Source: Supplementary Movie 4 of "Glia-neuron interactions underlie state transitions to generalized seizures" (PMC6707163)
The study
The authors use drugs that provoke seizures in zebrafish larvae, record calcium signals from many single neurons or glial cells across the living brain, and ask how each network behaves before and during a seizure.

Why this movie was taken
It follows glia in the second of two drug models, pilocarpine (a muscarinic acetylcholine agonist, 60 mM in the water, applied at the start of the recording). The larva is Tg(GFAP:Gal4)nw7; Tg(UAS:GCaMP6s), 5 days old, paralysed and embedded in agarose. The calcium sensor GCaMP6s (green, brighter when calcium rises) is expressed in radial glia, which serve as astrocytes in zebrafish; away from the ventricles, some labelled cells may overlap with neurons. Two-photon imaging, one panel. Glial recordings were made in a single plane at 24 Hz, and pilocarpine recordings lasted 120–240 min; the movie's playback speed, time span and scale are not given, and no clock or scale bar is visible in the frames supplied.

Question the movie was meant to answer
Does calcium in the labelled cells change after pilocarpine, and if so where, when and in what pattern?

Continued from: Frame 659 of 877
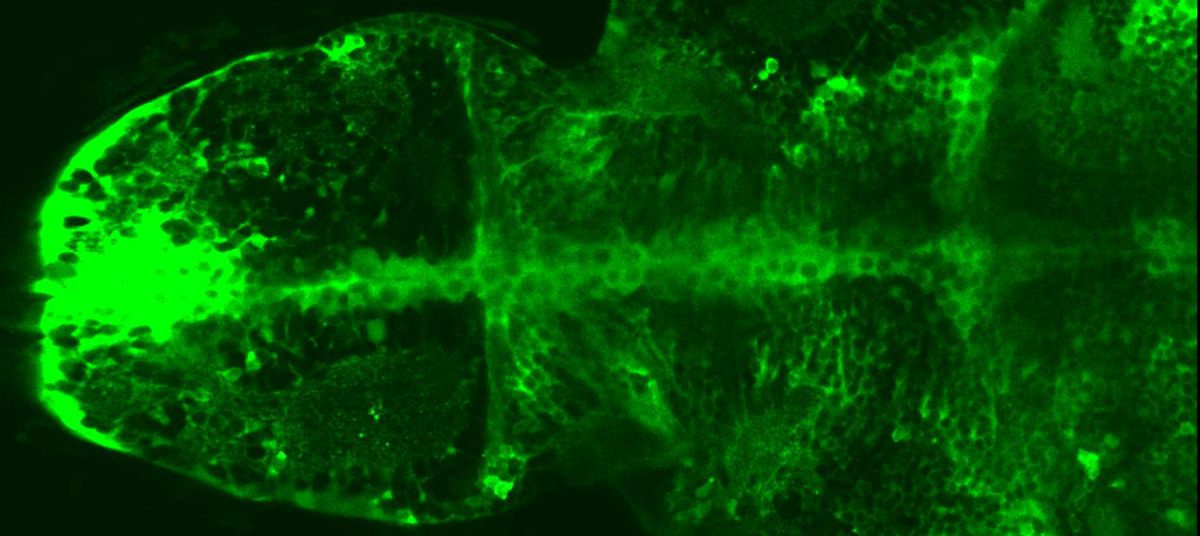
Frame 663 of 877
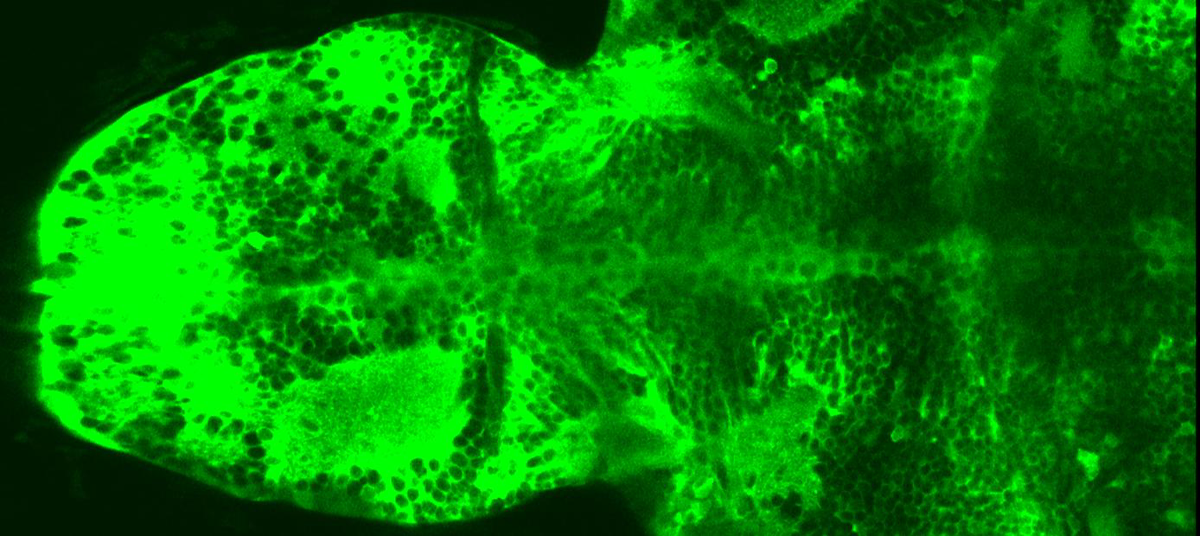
A second, larger calcium surge now rides on top of the third event and recruits the telencephalon, including the neuropil that earlier events largely spared. The lateral diencephalon and midbrain, which were already easing, rise again on both sides, with a patch of lateral midbrain neuropil; the telencephalon follows within about two movie frames. By the current frame one telencephalic neuropil is near saturation and the other hemisphere has bright lateral and posterior patches. Calcium also outlines densely packed dark nuclei throughout the forebrain, either in thin glial sheets wrapping neurons or in the cytoplasm of labelled neurons. Individual bright cells stay in place, so drift is unlikely.

Ventricular midline cells and the transverse band do not recover during this surge; they simply hold the load they took on moments earlier, and look fainter only beside their brightened surroundings. The midline was therefore filled by the event's opening lateral-first wave, and the periphery has now been driven twice in quick succession.

Intense synaptic release of glutamate and potassium probably drives this surge, as in a seizure, through glial receptors and store release, but neuronal activity is not separately measured. In glutamate-transporter-deficient zebrafish, seizures in neurons and astroglia coincide with an abrupt rise in extracellular glutamate (PMC9297858). The rear midbrain gains less, so recruitment is forebrain-weighted.

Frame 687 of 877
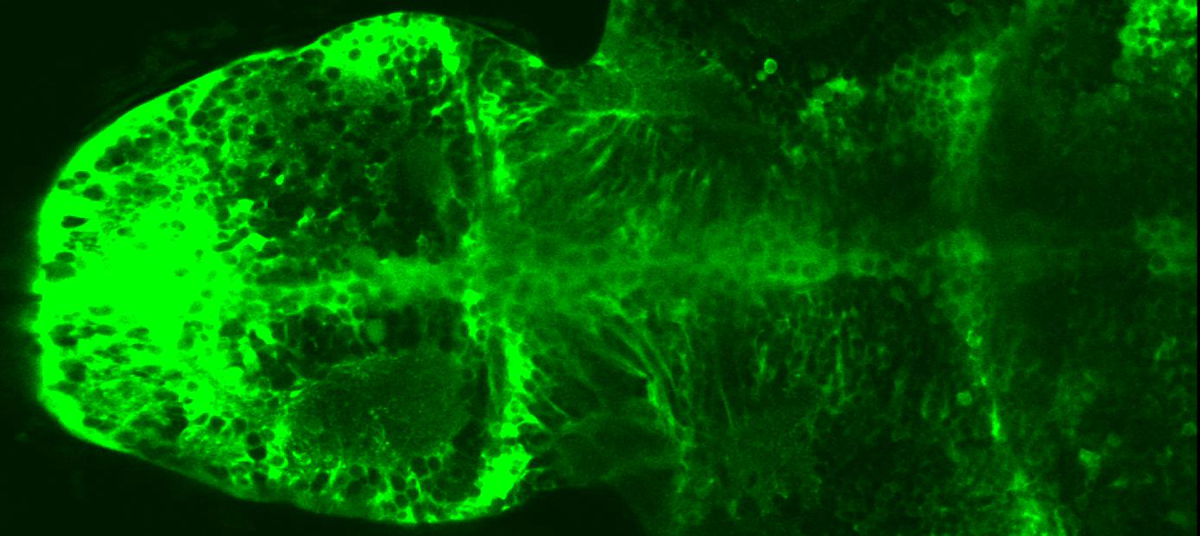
The telencephalon is ending its strongest calcium rise while the glia lining the ventricle keep theirs. Calcium first spreads further through the bulbs and cell-dense rim, where GCaMP6s saturates, even as the telencephalic neuropil begins to fall. The neuropil then dims steadily, leaving fine branched processes and puncta that the diffuse signal had hidden. Midbrain cell outlines and lateral diencephalon fade too, while the bulbs clear only in their outer parts and stay saturated around the midline.

The lining of the telencephalic–diencephalic border, which lagged as a dark line between two bright territories, fills early in this period, later than the tissue on either side, and then eases more slowly than the neuropil. The telencephalic midline strip hardly changes, and the diencephalic and midbrain midline loses only a little. Different time courses around stable cells argue against drift. Neuropil probably falls first because synaptic drive wanes and fine processes pump calcium out quickly, while store release prolongs the signal in glial cell bodies and thicker processes near the ventricle. Faster-clearing neuronal neurites could also contribute. The neuropil-to-lining order at the border resembles the earlier inward recruitment, though no single cell can be traced.

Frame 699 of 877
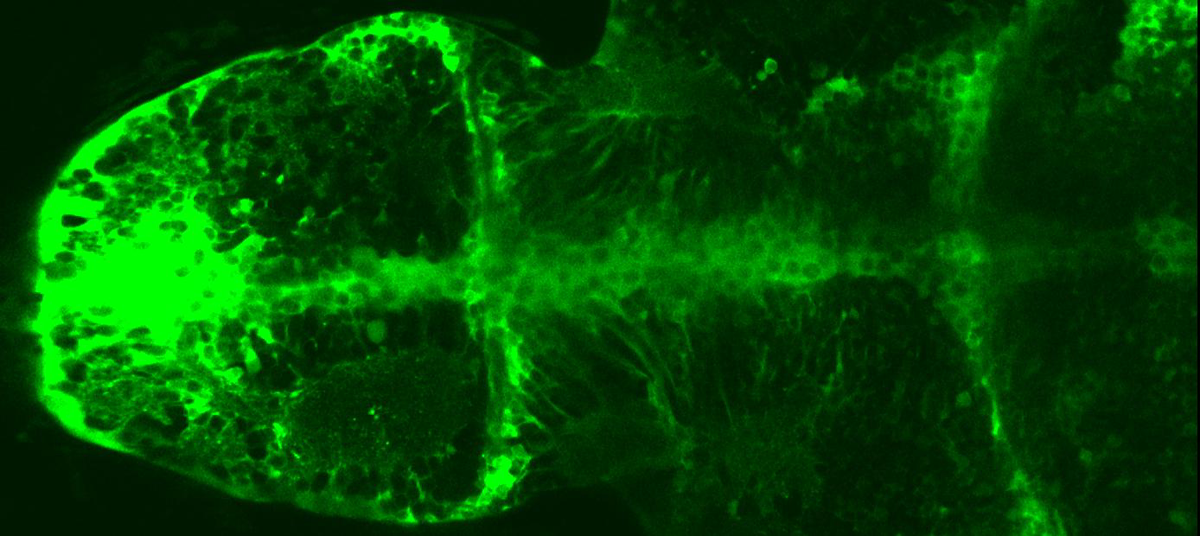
The calcium rise is now retreating to the midline: glia along the ventricle hold their calcium while the surrounding tissue clears it. Rounded cells from the diencephalon into the midbrain stay on a plateau, brightening by only a few per cent, and the telencephalic midline strip and medial transverse band barely change. They stand out more mainly because their surroundings darken. Over the same period, lateral diencephalic processes, outer telencephalic cells, the lateral telencephalic edge and outer bulb profiles dim, and telencephalic neuropil reaches its resting level. Away from the midline, the lining of the telencephalic–diencephalic border is also declining. Telencephalic puncta stay in place, so drift is unlikely.

This midline filled early in the third event and has stayed loaded since, through and beyond the forebrain surge. Slow store release in ventricular somata, coupled by gap junctions, could sustain it after synaptic drive to the processes wanes; slower pumping, or a separate, slower cell population, remains possible. GCaMP6s around the bulb midline is still saturated, hiding any change there.

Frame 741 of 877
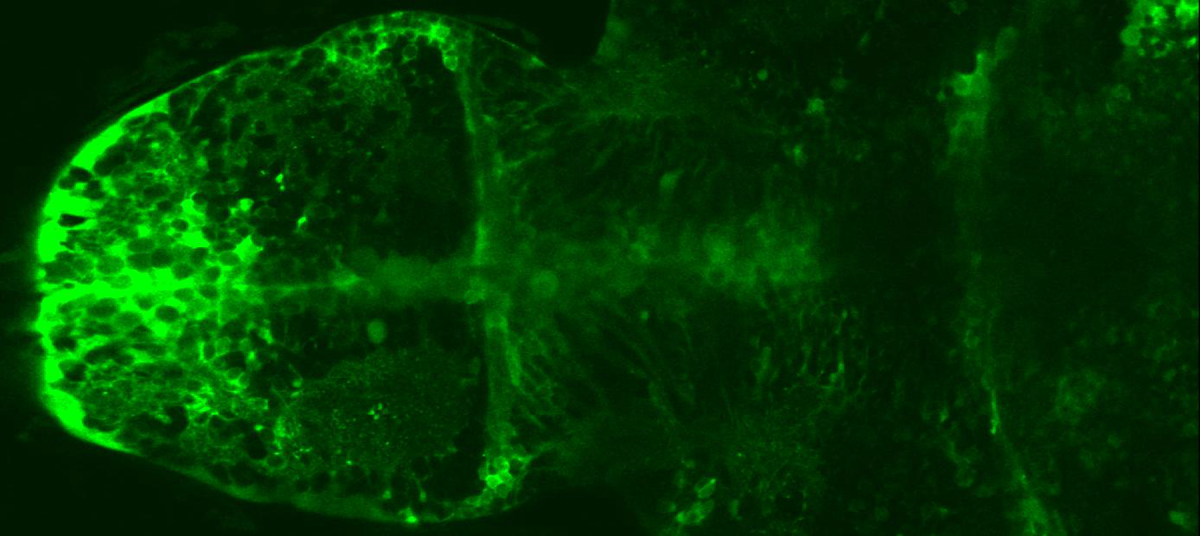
The ventricular glia now clear the calcium they have held since the third event, and the network returns toward local signalling. After a brief plateau, recovery along the midline is staggered: the rearmost midline cells and the medial transverse band empty first, the telencephalic strip and diencephalic group follow, and the chain of midbrain cells is among the last to fade, with a lateral limb of the band. The same broad order followed the first event, so it is probably a property of these regions rather than of one event. Around the bulb midline, dark nuclei emerge first at the edges and then throughout, leaving a bright midline seam; saturation hides when that decline began. Telencephalic puncta hold their places, so drift is unlikely to explain it.

Slow clearance probably reflects pumps refilling stores after release ends. The staggered decline suggests that gap junctions, if open, do not make these cells recover as one unit; regional differences in input or peak load could set the order. By the current frame, a small lateral cluster behind the forebrain brightens alone, and one rounded midline cell behind the telencephalic border stays distinct as its neighbours dim.

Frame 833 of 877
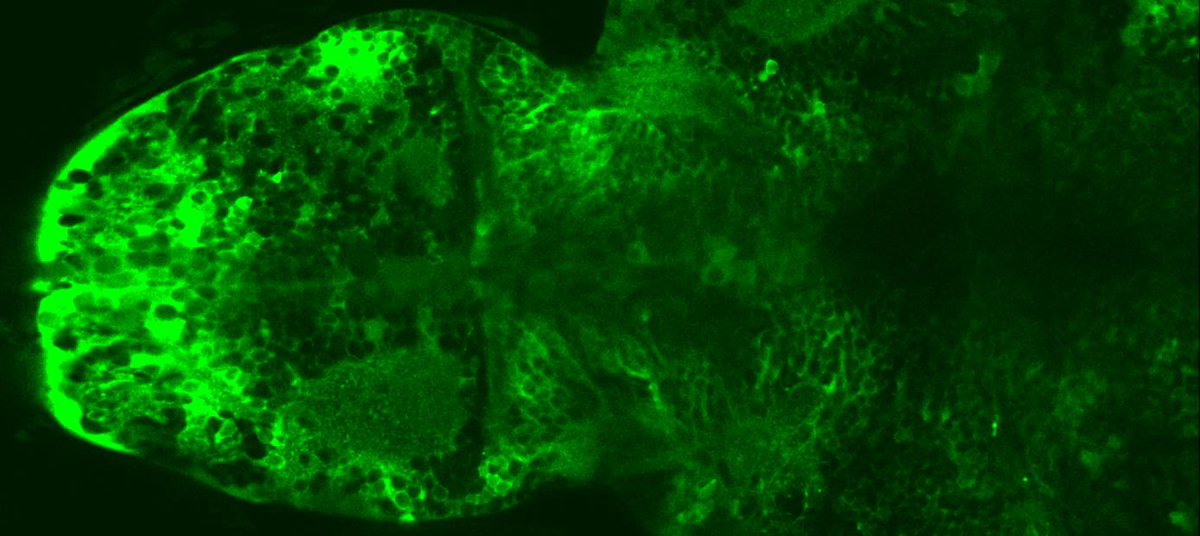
A fourth calcium rise appears to be starting, after a long recovery with a slow build-up. Ventricular midline cells and the transverse band finish clearing calcium, while a cluster at one lateral telencephalic edge gains it unevenly, step by step, until much of it saturates GCaMP6s. Glial outlines in the opposite lateral midbrain, and much of the bulb, also brighten gradually. In the last several movie frames the build-up steepens: telencephalic neuropil near the cluster and in the other hemisphere begins to rise, then processes and honeycomb-like outlines behind the border light up in the diencephalon, first and most strongly on the cluster's side, with a smaller rise on the other and in lateral midbrain.

The cluster could mark rising local neuronal drive or glial store release. Its side leads in the diencephalon, but the opposite neuropil rises at nearly the same time and no continuous front travels from it, so it need not be the trigger. Broad neuronal input that is stronger on one side fits well. The dark posterior midline again fits a lateral-first onset. The telencephalic puncta and a rounded midline cell stay in place and are gradually drowned by diffuse signal, so the telencephalic rise is probably calcium rather than a focal shift.

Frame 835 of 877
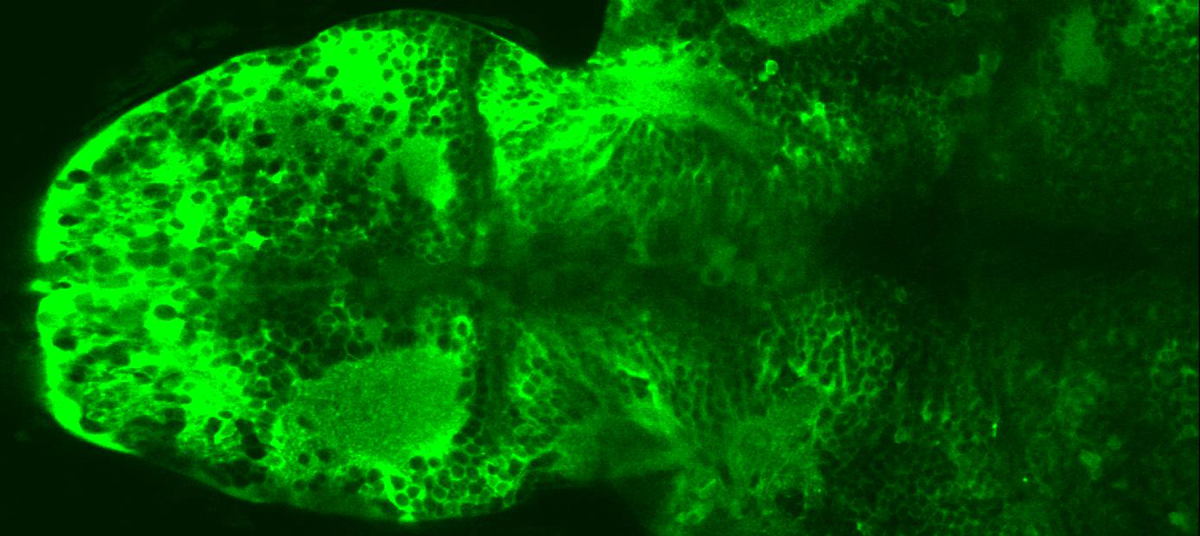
The fourth rise is now a strong forebrain event, with calcium loading the periphery while the ventricular midline stays out. Lateral diencephalic cells and the processes converging beside them approach GCaMP6s saturation on the side of the earlier cluster, and rise less on the other. Telencephalic neuropil brightens in both hemispheres, most extensively opposite that cluster, and calcium outlines densely packed dark nuclei around it, along with one ring-shaped cell near the posterior midline. Lateral midbrain joins modestly, including a separate neuropil patch.

These gains are too large and widespread for focus drift. In the third event the telencephalon joined after the midline had lit up; here it joins while the midline and border lining remain dark, so midline loading is not a prerequisite. Intense synaptic release probably drives calcium into fine glial processes across these neuropils, though labelled neurons could contribute. Opposite side biases in diencephalon and telencephalon argue against simple spread from the cluster.

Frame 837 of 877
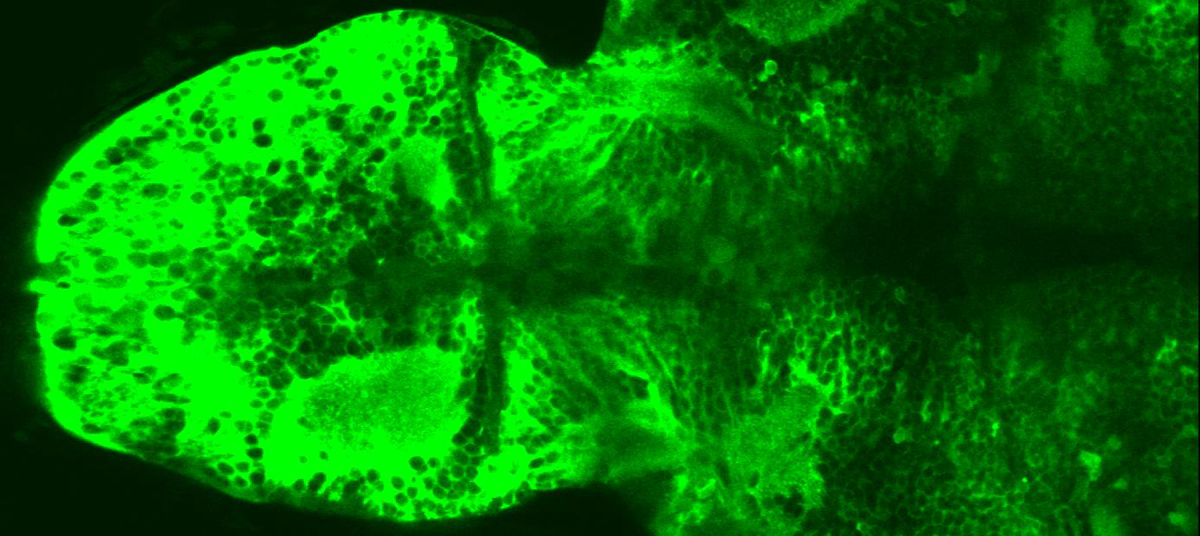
The fourth event is now close to engulfing the forebrain, with calcium saturating GCaMP6s across much of both bulbs and the cell-dense telencephalic rim, where dark nuclei stand out in a continuous labelled meshwork. The larger telencephalic neuropil fills unevenly, its lateral margin near saturation while its core rises less; probably input or store release is stronger at the margin. The lagging half of the diencephalon catches up beside the border, so the side bias I noted there was partly a difference in timing.

The telencephalic–diencephalic border stays dark between two saturated territories, and most of the ventricular midline remains unrecruited. Calcium therefore does not seem to spread by contact through that lining, and intense neuronal drive reaching both sides fits better. Intracellular store release could amplify the response, and labelled neurons may contribute. Many cells keep their places, so movement cannot explain the broad rise. The lateral midbrain on the side of the larger neuropil now joins strongly, with honeycomb-like outlines and its neuropil patch lighting up, whereas the farther rear midbrain gains less; recruitment is still forebrain-weighted.

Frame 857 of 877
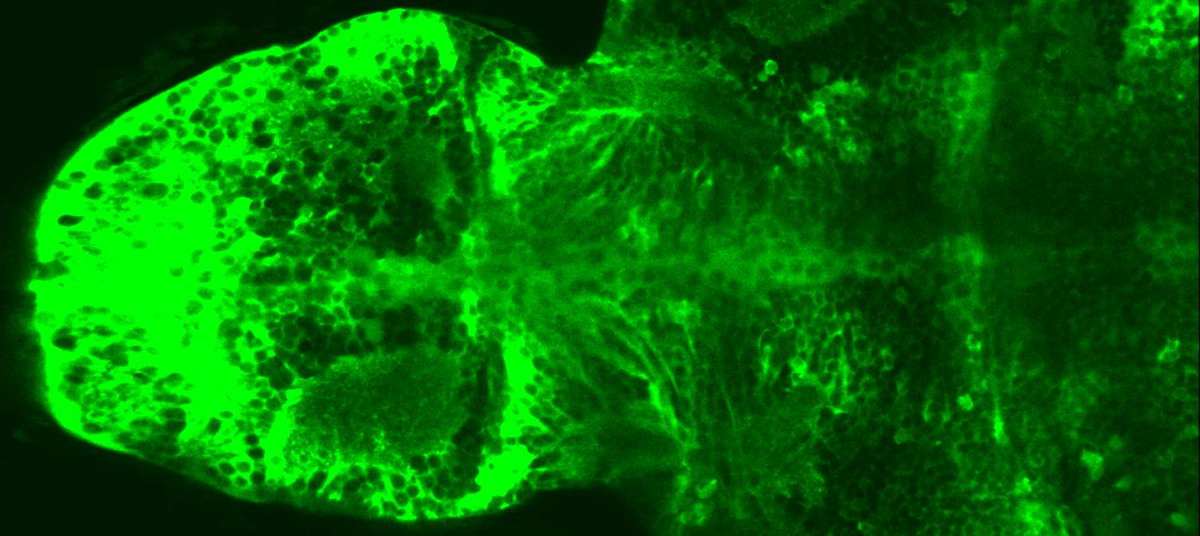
The fourth event now moves inward: radial glia lining the ventricle load with calcium while the telencephalic neuropil clears it. The midline from the telencephalon through the diencephalon lights up first, with the medial border lining. Rounded cells farther back and the transverse band follow, and all then hold a plateau. The midline I called unrecruited was therefore late, not spared.

This front-to-back order fits calcium release passing between coupled ventricular glia, through gap junctions or released ATP, though staggered input could mimic it. Lateral tissue before midline has now opened every widespread event.

Both telencephalic neuropils dim steadily from the start of midline loading, as do lateral diencephalic processes, probably because synaptic drive wanes while store release sustains the ventricular somata. The central bulbs saturate GCaMP6s as the outer rim begins to recover. Cell outlines stay largely in place during the plateau, so the continuing neuropil decline is not focus drift.

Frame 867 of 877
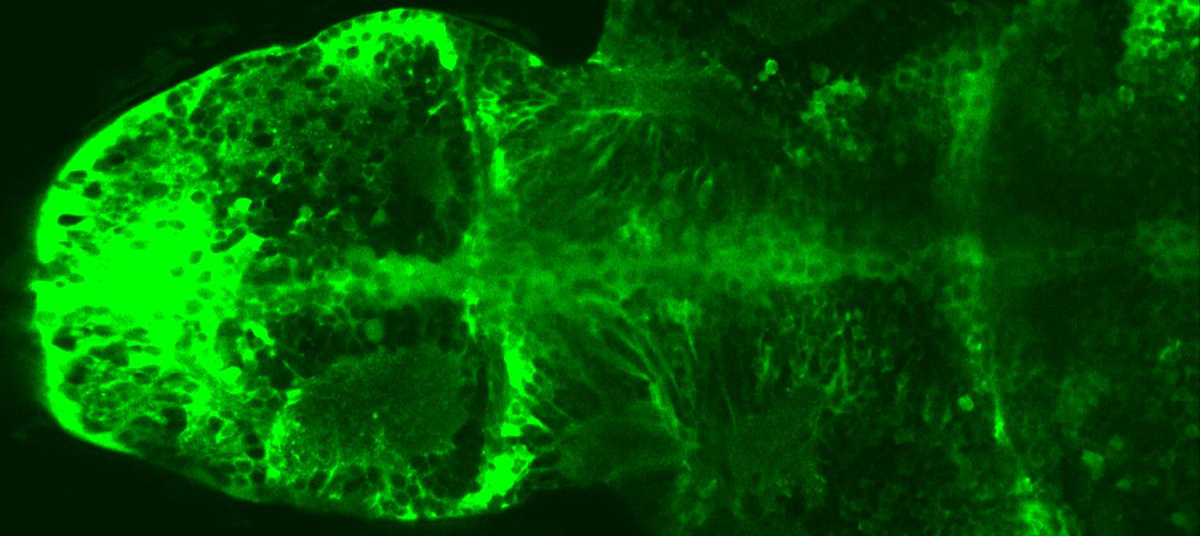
The fourth event is now clearing from the periphery inward while the ventricular glia keep their calcium load. Across the outer bulbs and telencephalon, labelled outlines around dark nuclei dim steadily, and the saturated mass shrinks toward the bulb midline. Lateral diencephalic processes and midbrain honeycomb outlines fade at the same time, and one telencephalic neuropil thins enough to show its puncta again. The midline strip, the cells behind it and the transverse band barely change, and cell outlines stay in place, so this is calcium recovery rather than drift.

The third event ended the same way, making a persistent midline phase a repeatable feature. Lateral glia probably pump calcium out once synaptic drive ends, while store release or slower pumping holds it in ventricular somata. A few individual bulb cells stay saturated as their neighbours recover, so clearance also differs cell by cell; these could be neurons or high expressers. Saturation still hides the central bulb's course.

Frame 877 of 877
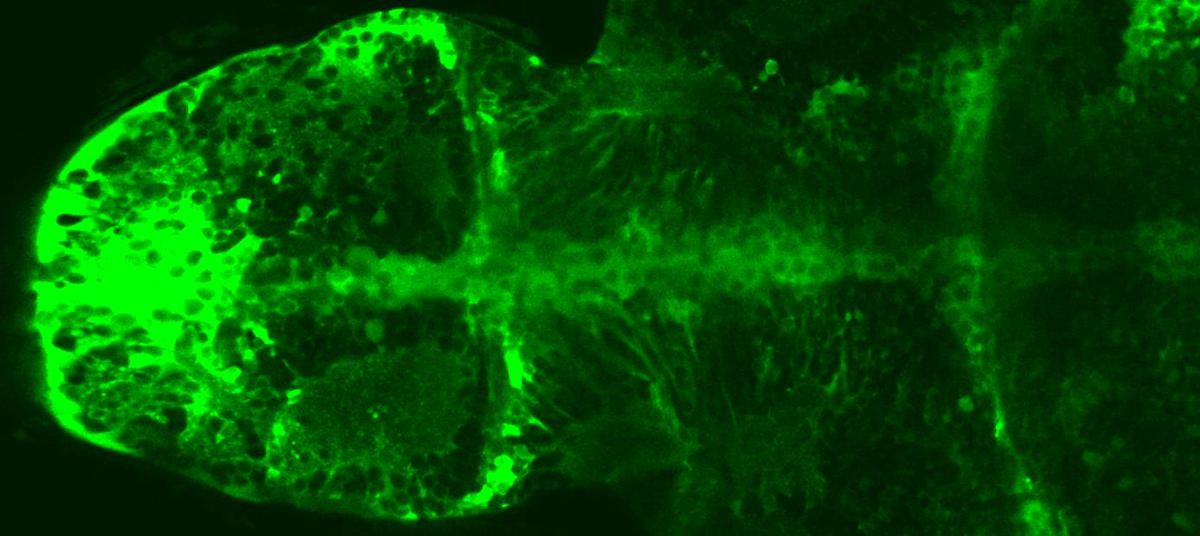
The fourth event is still draining from the periphery when the movie ends, and the ventricular glia have only begun to slip from their plateau. Telencephalic neuropil, lateral midbrain outlines and the fan of processes behind the border fade a little further. At the lateral border, saturated clumps shrink toward separate cells. More dark nuclei appear within the bulb's saturated mass, so calcium is starting to clear there too. The midline strip, the cells behind it and the transverse band lose roughly a tenth of their signal or less and stay bright with outlines in place, which argues against drift. Continued store release or slow pumping probably holds their calcium up, although slow sensor decay could add to the lag.

Over the movie, isolated signalling gave way to brief bilateral flashes and then to recurrent, widespread calcium rises, usually opening laterally and ending with a slow midline phase. Strong neuronal drive is a plausible cause, but without a neuronal recording in this larva, or an untreated control here, direct muscarinic action on glia cannot be excluded.

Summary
Radial glia, the astrocytes of the zebrafish brain, sense transmitter and potassium released by neurons and can answer with calcium entry and store release. The movie has no clock, so times are frame numbers. Until about frame 260, labelled cells mostly signalled singly or in small groups, apart from a midline burst near 37 and faint bilateral flickers. Processes on both sides of the diencephalon then flashed together (263, 333–339, 385–391), and the two strongest flashes were followed at once by the central bulbs. After a quiet spell, the first widespread rise came at 491, starting in bulbs and lateral processes and reaching the ventricular midline and transverse band by 493. It had largely cleared by 603. A second, partial event began at 617. A third began at 655 with the same lateral-to-midline order; at 661 a larger surge followed, filling the telencephalon by 663. The midline stayed loaded beyond 699 and cleared by 741. A fourth built up from about 825, nearly engulfed the forebrain at 837 and loaded the midline by 845. At 877 the periphery was clearing while ventricular cells remained bright. Strong neuronal drive, prolonged by store release, is a plausible but untested mechanism.

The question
Largely answered for where and in what order. Calcium in the labelled cells changes during pilocarpine exposure: isolated signalling gives way to brief bilateral flashes (263–391), then to four widespread events (491, 617, 655–661, about 833). All four involve bulbs, diencephalon, midbrain and at least part of the ventricular midline; telencephalic neuropil joins strongly only in the last two (663, 835–837). Each event opens laterally, reaches the midline a few frames later and clears last there and in the central bulbs. Movement cannot explain changes this large. Without an untreated control, the movie alone cannot prove that pilocarpine caused them, although in other larvae seizure-like field potentials appeared with 30–50 mM pilocarpine and not in controls (PMC11333333). Nor can it give real times, separate glia from labelled neurons everywhere, show whether neurons led, or establish that these were seizures.

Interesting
1. Ventricular glia hold calcium while lateral processes and neuropil clear it (493–521, 687–711, 857–877). The study's movie of glia under another convulsant, PTZ, shows the same lateral-first onset and lingering midline, so it is not peculiar to pilocarpine. Slow store release or pumping could sustain it; in mouse astrocytes calcium often runs from distal processes to the soma (PMC11089000). The pattern is clear; the mechanism is a guess. Sparse labelling could follow single cells from process to soma, with IP3-receptor or gap-junction block.

2. Telencephalic neuropil joins strongly only in the third and fourth events. In the study's pilocarpine movie of neurons, from another larva, the telencephalon saturates twice while the ventricular midline stays dark. The late forebrain surges may therefore match neuronal seizures, and the flashes and first two events may be glial responses to weaker or different input. Noradrenaline, which drives synchronous astroglial calcium rises in other work (PMC8215280), is one candidate. Four events in one larva make this tentative; dual-colour imaging of neurons and glia, with adrenergic block, could test it.

3. A lateral telencephalic cluster fills before the second event (from about 597) and again, stepwise, before the fourth (about 760–833). In the pilocarpine neuron movie, similar lateral telencephalic foci brighten on both sides well before the first large rise, so the cluster could sit beside an early neuronal focus. No continuous front spreads from it, and its filling at 619–651 did not at once recruit the telencephalon, so I doubt it is sufficient. Ablating or optogenetically activating it, with neuronal imaging, would test its role.

